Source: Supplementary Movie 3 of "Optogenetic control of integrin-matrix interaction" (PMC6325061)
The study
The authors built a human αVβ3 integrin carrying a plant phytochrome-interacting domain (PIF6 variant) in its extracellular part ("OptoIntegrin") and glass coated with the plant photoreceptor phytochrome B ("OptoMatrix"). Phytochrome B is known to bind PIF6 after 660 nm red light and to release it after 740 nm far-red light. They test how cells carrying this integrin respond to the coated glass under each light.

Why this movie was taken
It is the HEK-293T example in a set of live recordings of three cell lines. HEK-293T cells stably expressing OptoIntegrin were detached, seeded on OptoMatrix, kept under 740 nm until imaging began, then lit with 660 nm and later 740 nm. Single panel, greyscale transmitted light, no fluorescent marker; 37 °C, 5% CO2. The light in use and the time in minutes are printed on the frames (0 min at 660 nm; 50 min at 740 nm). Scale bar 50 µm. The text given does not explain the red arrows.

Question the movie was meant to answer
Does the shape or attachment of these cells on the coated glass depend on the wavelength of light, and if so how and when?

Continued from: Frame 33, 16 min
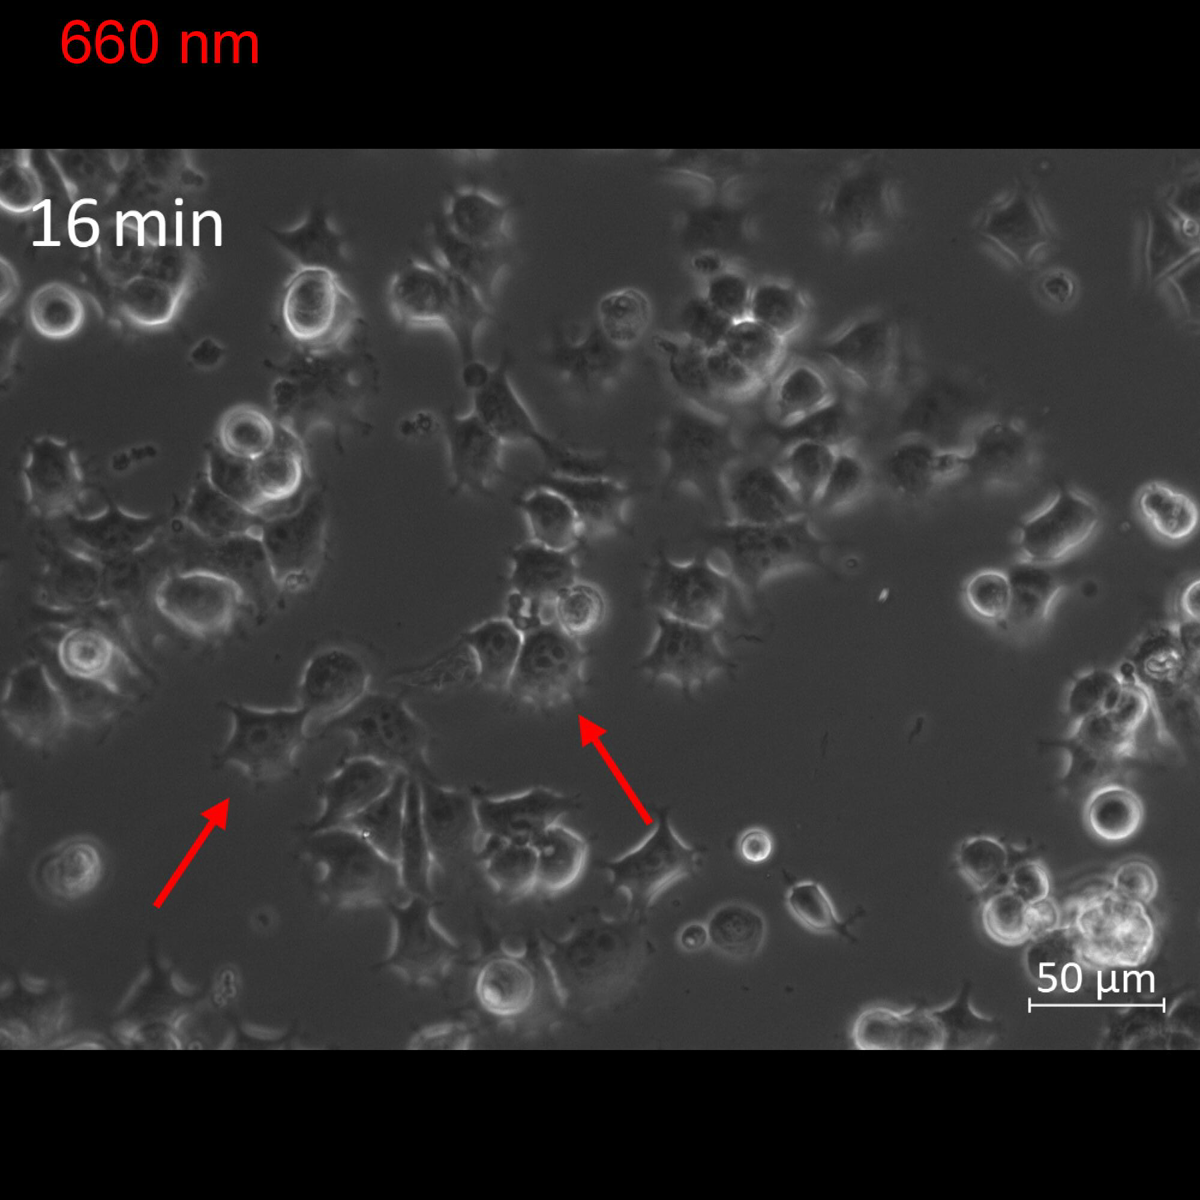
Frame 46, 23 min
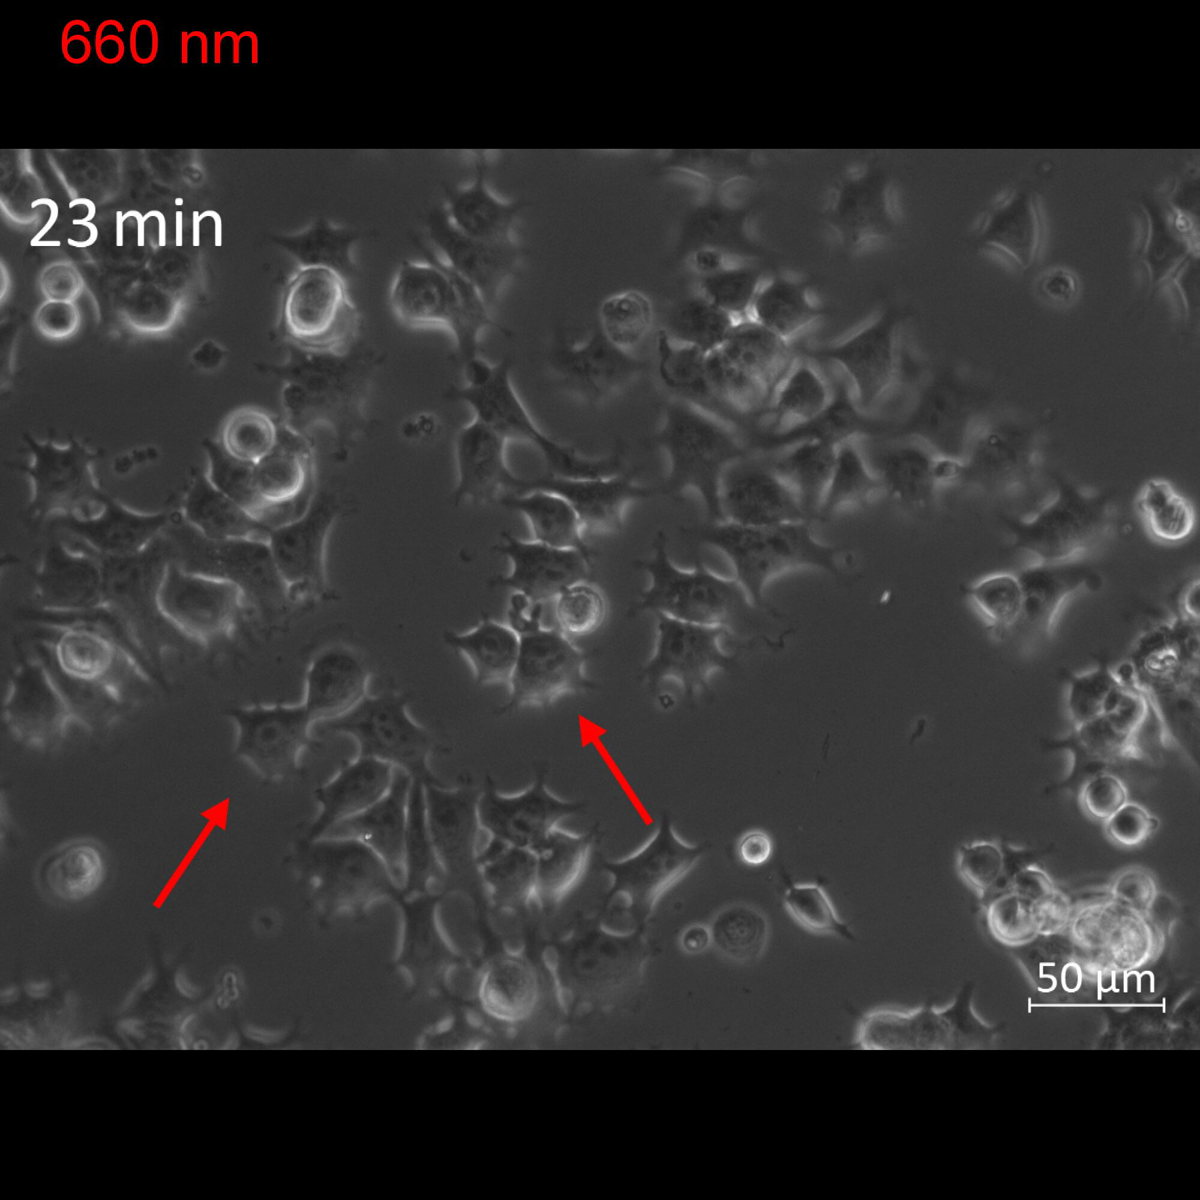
Two of the unspread spheres turn out to have been in mitosis. The isolated cell near the right edge elongates at about 18 min, is pinched by a furrow at 19 min and is two round daughters by 20–21 min; a sphere at the upper left does the same at about 20–22 min. An actomyosin ring at the equator probably drives this cleavage. In other cells, focal adhesions are dismantled at mitotic entry (PMC9106588), and integrins that do bind matrix during mitosis fail to connect to actomyosin, so the cell cannot spread (PMC10104879). These two therefore probably stayed round because of cell-cycle state; low OptoIntegrin need not be invoked for them. The small sphere beside the star-shaped cell neither divides nor spreads, so it remains unexplained.

Some interphase cells continue to spread and pull. The broad body at the top of the right-hand chain loses its bright edges and flattens, its round lower neighbour becomes angular, and the upper cell of the lower clump sharpens into several anchored points. Attachment therefore still grows in these late responders under 660 nm, although flattening across the field has nearly stopped since about 19 min. Native integrins remain possible contributors.

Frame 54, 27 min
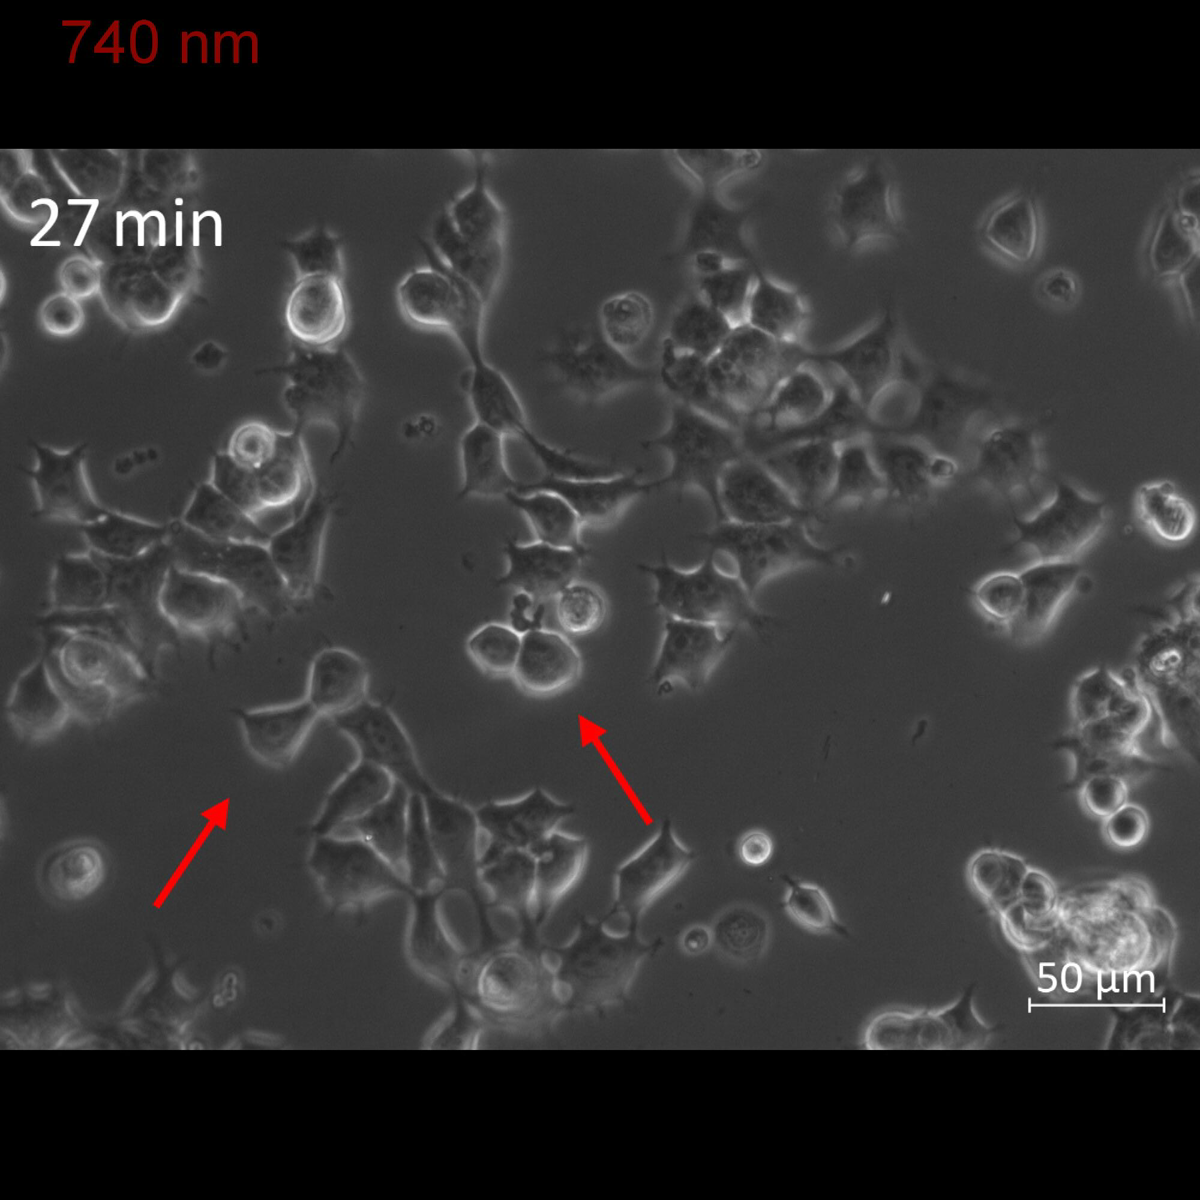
The cells lose grip at the switch to 740 nm at about 25 min and pull back toward a rounder shape. At 24 min the two lower cells of the clump at the right arrow still have anchored points and a spread fringe. The fringe draws in at 25 min, within about half a minute of the printed switch and already in the last frame still marked 660 nm. By 26 min most points are gone, and by 27 min both cells are smooth, bright-edged and thicker. The left-arrow cell loses its lower corners but stays pinned at one tip and to its neighbour, and cells in the upper chain draw into narrow strands. The right-hand chain, still flattening until 24 min, reverses too.

Phytochrome B has probably released PIF6, leaving actomyosin tension built up under 660 nm unopposed. That would explain why so many cells retract together, whereas they spread at different times. The right-arrow pair was already thickening slightly before the switch, so tension was near the limit of its grip. Neighbours stay joined, so cell–cell adhesion seems to survive.

This is the best evidence yet for light control, because ongoing adhesion through native integrins alone would not predict the reversal, though those may hold the cells that remain angular. A general light or stress response needs cells lacking the PIF6 tag to exclude.

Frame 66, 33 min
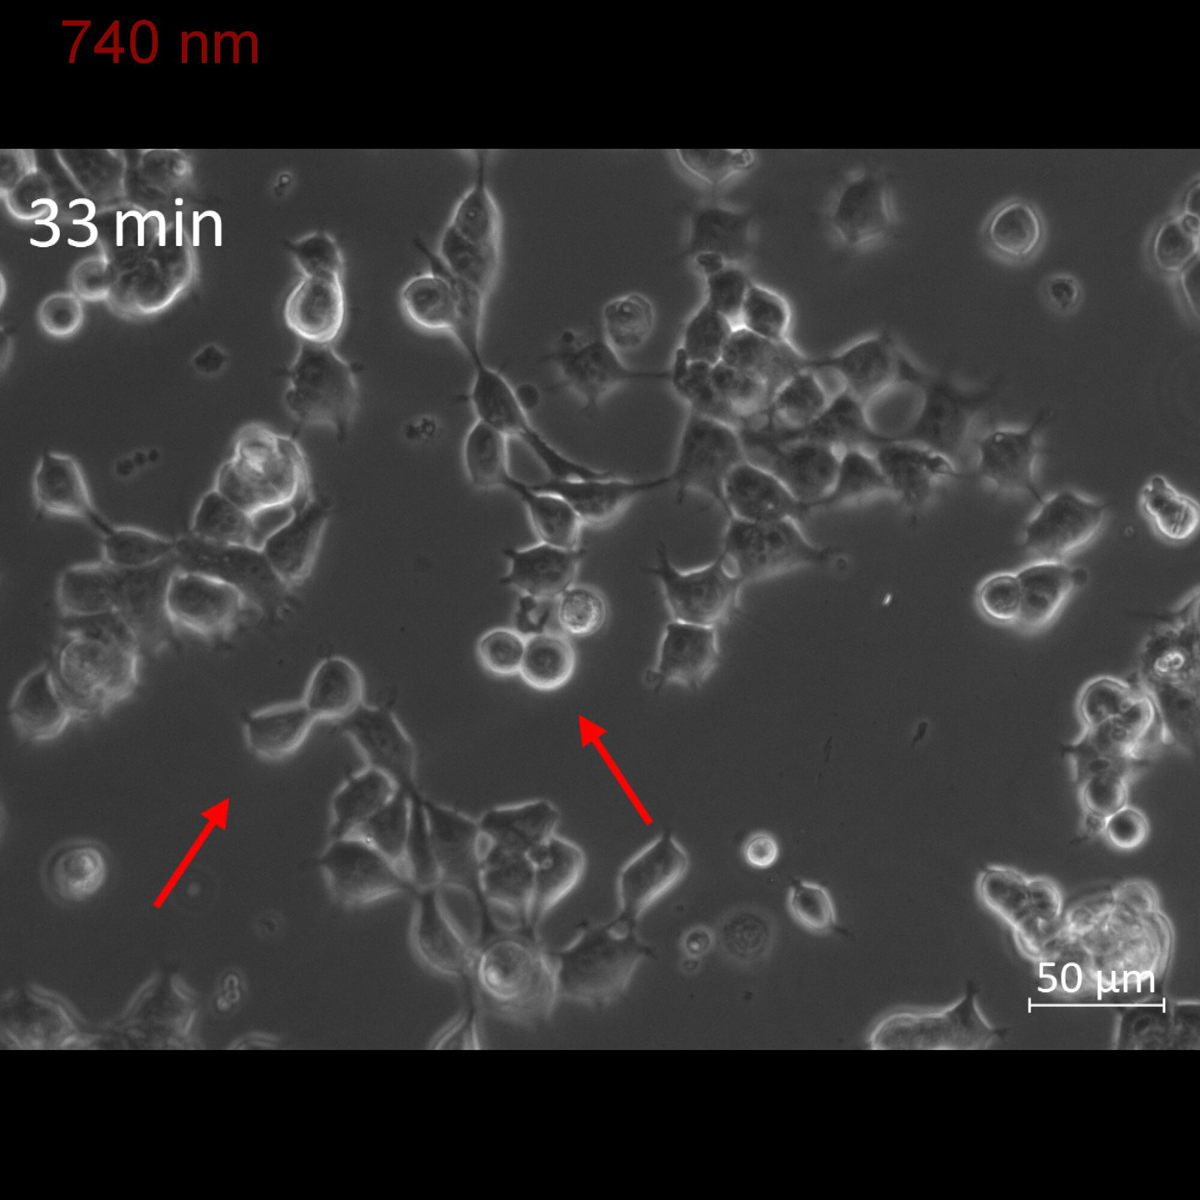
Cortical tension is still rounding the cells up as their remaining anchors give way one by one, more gradually than in the first two minutes after the switch. The two lower cells at the right arrow are now near-spheres, and the isolated triangular cell at upper right loses its corners to become round, so its own contraction is enough, without neighbours pulling. The spiky cell at the left edge drops its outer corners and becomes a teardrop tethered to its neighbour.

Where cells stay joined, the released tension probably pulls on their junctions: a gap opens inside the left cluster, and a cell left of the upper cluster shrinks inward but keeps a thin strand to it. Cell–cell adhesion therefore mostly, but not everywhere, survives.

Reversal is incomplete. The pair right of centre and the left-arrow cell keep anchored points, perhaps through native integrins, persistent OptoIntegrin bonds or passive retraction fibres. These frames cannot separate those possibilities.

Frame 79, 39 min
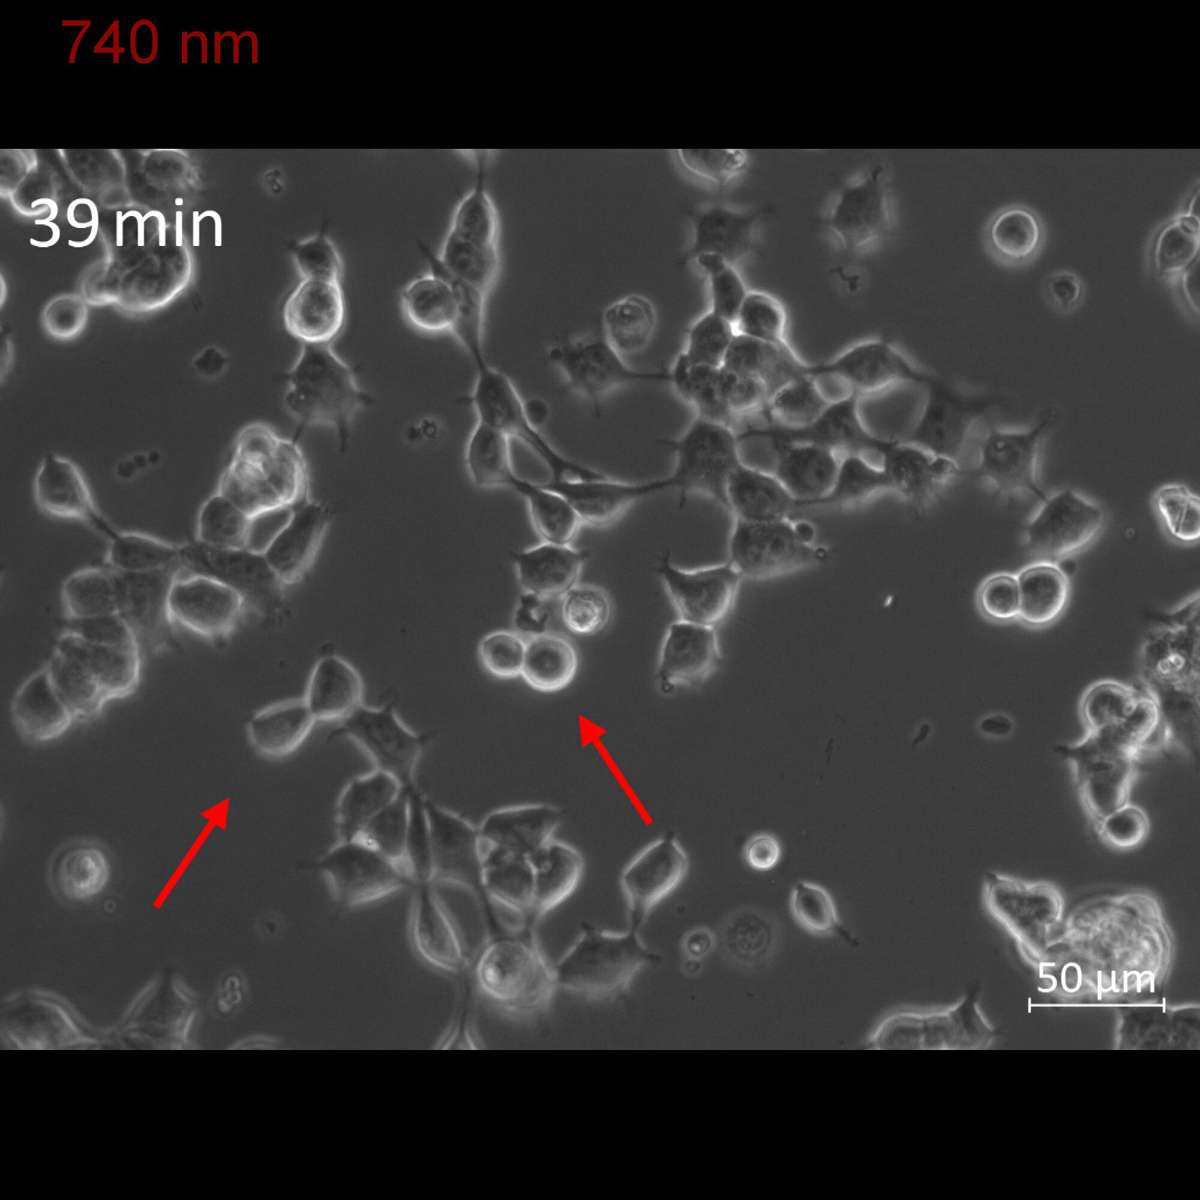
Retraction under 740 nm has slowed to a few late releases, as though most of the light-sensitive grip went early. In the pair below the angular cell at right, the right-hand member still has a pointed corner at 33 min, draws it in over the next few minutes, and is nearly spherical by about 37–38 min. The left-arrow cell also smooths its remaining corner into an oval. At least some anchors noted at 33 min were therefore slow to fail rather than permanent, probably as actomyosin tension peeled off the last bonds or retraction fibres.

Other cells narrow without letting go: one in the lower cluster thins to a spindle, and a cell beside the gap in the upper cluster draws out into arms. Neighbours still hold their ends, so junctions may now resist rounding.

Of the two daughters born near the right edge, the lower stays a round sphere, while the upper loses its separate outline against the narrowing cell above it. A round daughter is expected without OptoIntegrin ligand, though recent division could also explain it. Several isolated spiky cells remain flat, so native integrins could still contribute.

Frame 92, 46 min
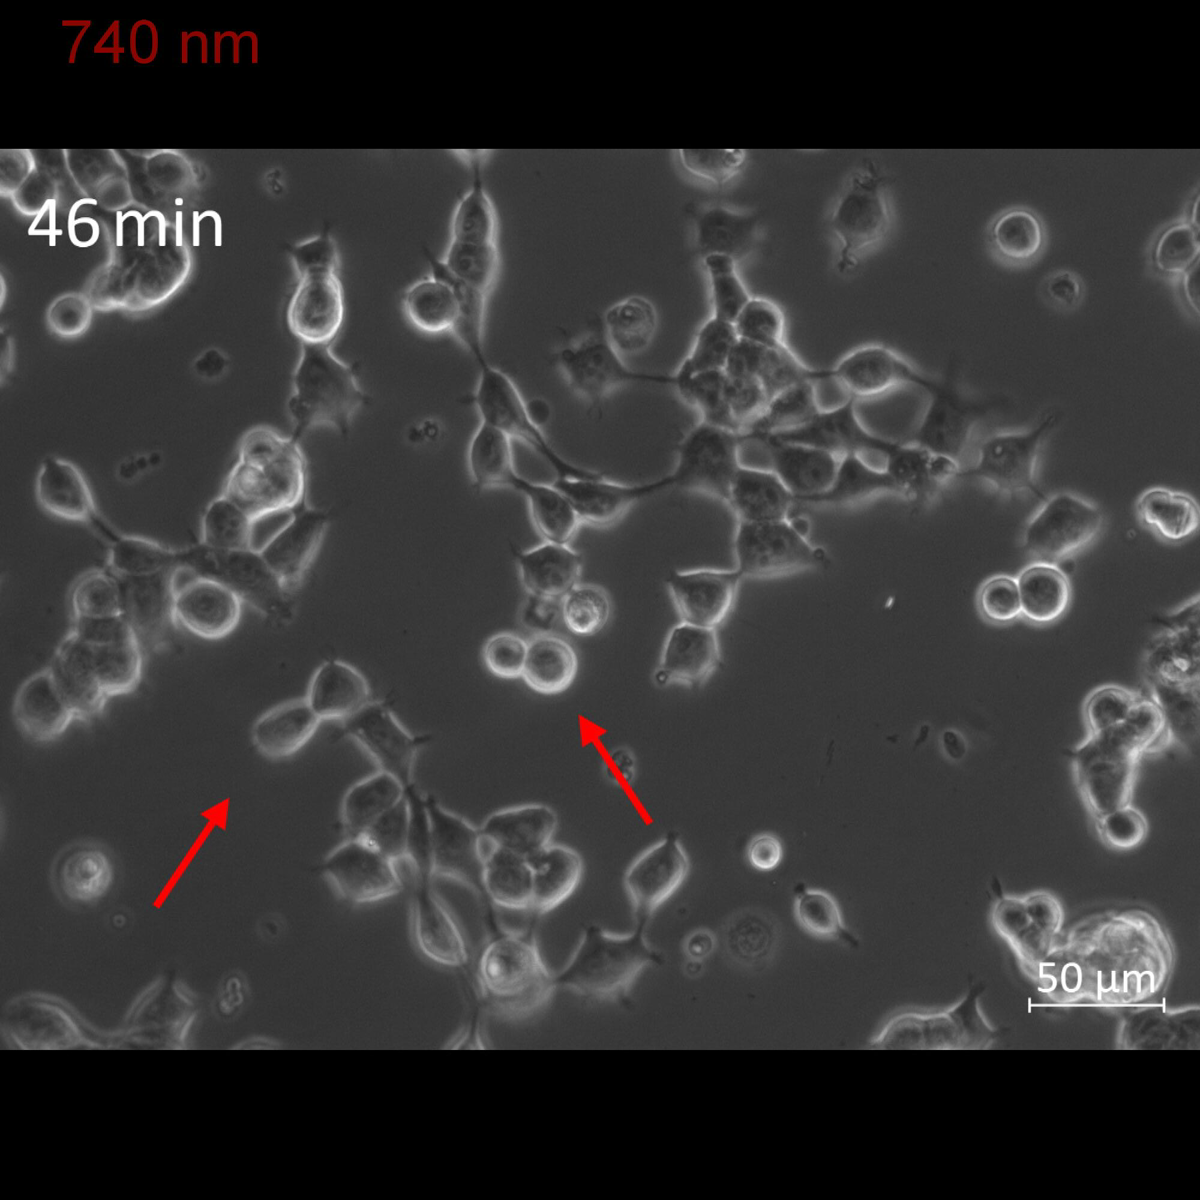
Little grip is left to lose under 740 nm, and only a few weak anchors are still failing. The pointed cell beside the large lower-right clump draws in its sides and becomes lobed, held by a thin tether. In the left cluster, two cells become rounder and brighter-edged while staying joined to their neighbours, so release from the glass still outpaces release from each other. A spiky isolated cell at the upper right looks narrower, but a drifting fragment lodges at its lower tip, so its outline there is no safe sign of release.

The right-arrow cells stay round and show no respreading, as expected if phytochrome B remains non-binding. Most stretched strands and angular cells hardly change; junctions, retraction fibres or native integrins could be resisting the remaining tension.

The lower daughter of the right-edge division is still a smooth sphere with no lamella about 25 minutes after cleavage. Daughter cells would normally respread after division, so this probably reflects the missing OptoIntegrin ligand as well as its recent mitosis, but one cell cannot separate the two.

